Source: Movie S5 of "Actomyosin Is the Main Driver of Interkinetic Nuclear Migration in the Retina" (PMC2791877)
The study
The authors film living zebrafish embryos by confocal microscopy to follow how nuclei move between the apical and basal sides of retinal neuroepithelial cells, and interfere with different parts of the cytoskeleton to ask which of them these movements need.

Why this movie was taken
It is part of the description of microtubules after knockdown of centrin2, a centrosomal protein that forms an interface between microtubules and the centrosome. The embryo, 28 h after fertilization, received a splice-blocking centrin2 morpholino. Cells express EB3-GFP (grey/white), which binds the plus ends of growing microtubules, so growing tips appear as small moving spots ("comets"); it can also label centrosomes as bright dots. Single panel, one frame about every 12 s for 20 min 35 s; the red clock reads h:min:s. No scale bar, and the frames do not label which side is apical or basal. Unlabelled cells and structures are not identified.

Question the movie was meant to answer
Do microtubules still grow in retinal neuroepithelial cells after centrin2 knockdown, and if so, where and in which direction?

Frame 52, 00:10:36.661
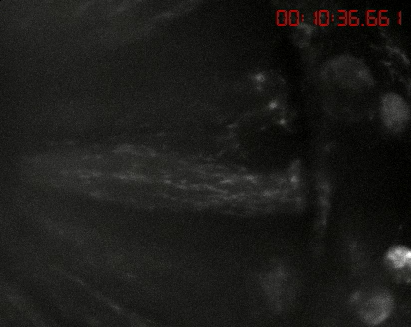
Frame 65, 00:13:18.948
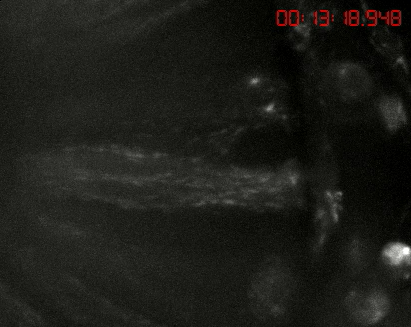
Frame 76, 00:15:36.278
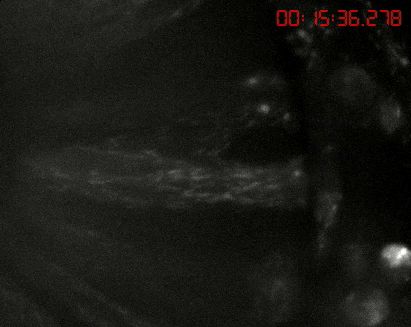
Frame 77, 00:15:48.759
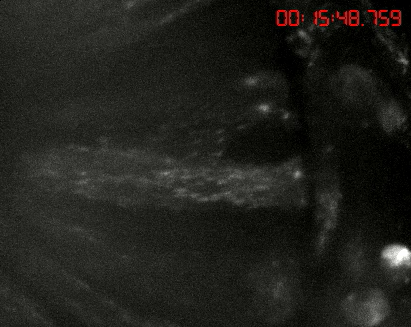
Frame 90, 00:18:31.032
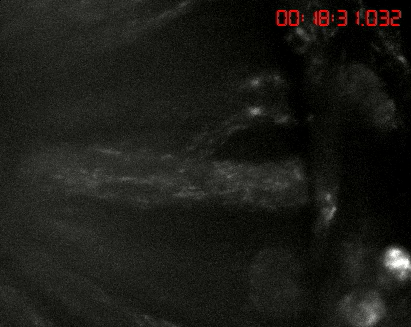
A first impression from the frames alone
A dark, smooth-edged domain becomes well defined at the apical surface where the neighbour's process bends and its foci sit basally. Frames: the gap between the two labelled territories is dark early on but poorly outlined. By about frames 77-91 it is a clear lens or dome resting on the apical border, and the neighbour's EB3 streaks curve over its basal side. Over the same period the neighbour's main foci lie farther basally, while the brightest cell's focus hardly moves. Established: neuroepithelial cells round up at the apical surface to divide. Inference: an unlabelled cell rounding up there could push the labelled process and its centrosome aside. The basal shift would then be passive crowding and not loss of centrosome anchoring, an explanation the notes did not consider. General dimming may exaggerate how sharp the gap looks.

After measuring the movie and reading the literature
Bright spots move toward the gap, not away
A dark gap beside a labelled retinal cell does sharpen and lengthen, but the neighbour's two bright spots shifted inward before it lengthened and moved sideways toward it, so being pushed aside is a poor explanation for this one event and its true cause remains untested.

Retinal progenitors span the epithelium, hold their centrosome at the apical surface in interphase and round up there to divide. The reader saw a dark, smooth-edged gap beside a bright EB3-GFP cell and proposed that an unlabelled rounding cell pushed the neighbour's process and centrosome basally.

First, what is missing: nothing labels the gap, the membrane or the chromatin, so no cell in the gap is shown. There is one such event in one movie, and a mosaic label prevents counting more.

The image feature is real. The gap is there from the start and becomes a clear lens late. Dimming contributes, but the basal edge itself advances about 30 px after frame 48 by two methods. Over the movie the neighbour's two foci move about 21 and 26 px basally; the brightest cell's focus shifts about 5 px and returns.

The pushing explanation meets three difficulties. The foci's shift precedes the gap's basal lengthening: half-way at frames 37 and 56 against about 72. The foci and a border spot move laterally toward the gap, not away from it, and the neighbour's apical edge keeps its place. And late in the movie the gap becomes longer and thinner, not rounder. Evidence on the other side must be stated: the gap's other border dents the brightest cell by about 10 px, peaking at frame 47, exactly while the foci first move, and the lower focus later moves in parallel with the tip. The dent relaxes while the foci continue, so it does not explain the whole shift, but local squeezing could contribute. Early gap shape could not be measured reliably.

A neighbour approaching mitosis is my leading but unproven alternative, at about 45%. One cluster resolves into two spots, and the lower one brightens. In Movie S10, before the drug acts, two of two examined cells, selected because they divided, show bright foci basal to the tip and then a spindle. Here the decisive test came out against it: no spindle or rounding appears in the remaining 18 min, the foci fade, and small apical spots appear. Overlapping cells or daughters after division remain possible.

The paper shows about the first 90 seconds of this movie for comet tracks; its centrin2 supplement figure does not address the gap. It reports that centrosomes leave the apical site for mitosis. Pushing of neighbouring processes by rounding cells is known in mouse cortex and apical crowding in zebrafish retina. A real observation, a cause not supported, and little left as new.

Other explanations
(a) Unlabelled rounding cell pushes process and foci (first reader): about 15-20%. For: the dent in the brightest cell rises together with the foci's first shift (correlation of x with dent -0.89 top, -0.84 lower, frames 21-53); lower focus and tip move together after frame 53 (r=0.91); brightest cell's focus and apical edge also shift 5-8 px then, so some local deformation is real. Against: the dent relaxes after frame 47 while the foci keep moving basally (correlation reverses to +0.79 and +0.84); lateral movement is toward the gap; late gap is elongated; border spot not displaced basally. Slow trends correlate easily, so none of these coefficients shows cause.
(b) Passive local tissue deformation, no mitosis in the neighbour: about 20% for part of the shift. For: the transient 5 px shift of the brightest focus accounts for up to about half of the lower focus's early movement. Against: it returns, the foci do not.
(c) Foci from overlapping labelled cells, or daughters after division: about 30%. For: late focus-plus-apical-spot arrangement. Against: apparent splitting of one cluster, no spindle earlier.
(d) Labelled material over the gap leaves the section, or haze falls: about 35% as contributor to the sharpening. For: wisps over the basal part until about frame 66, dimming. Against: gradient edge moves about 30 px.
(e) Lost centrosome anchoring after centrin2 knockdown: about 10%. For: morphant. Against: brightest cell's focus stays apical (1 cell); similar position in S10 without morpholino (2 cells).
(f) Whole-field drift: about 3%.
(a)-(c) overlap; percentages are not exclusive.

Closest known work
Nearest opened: PMC5931692 (keyword passages): in mouse cortex a rounding M-phase soma pushes neighbouring processes sideways within 10 um of the surface, and they recoil. Same: the reader's proposed pushing. Different: species, labelled dividing cells, no neighbour-centrosome displacement in the passages read. PMC2791877 (source, opened): centrosomes leave the apical site at mitosis; same explanation, event not described. PMC7538155 (opened, passages): apical nuclear crowding in zebrafish retina; nuclei, not centrosomes. PMC7262599 (abstract opening only): centrosome separation in late G2/early prophase. PMC3711042 (abstract opening only): unstable centrosome position on perturbation. Left as new: only one unexplained example, with no established mechanism.

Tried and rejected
Per-column upper-edge threshold failed. Watershed areas before about frame 55 unreliable and not used, so early domain area and shape are unknown. Free tracking of the border spot merged with the lower focus; replaced by peak lists and a fixed window, which limits how far that spot could appear to move. My first reading, that the foci moved before any change in the gap, was too wide: the lateral dent is concurrent, so the order claim is narrowed to basal lengthening. Positive control: the same peak finder recovers the separating foci in S10. Searches for neighbour-centrosome displacement found none in open papers; not proof of absence.

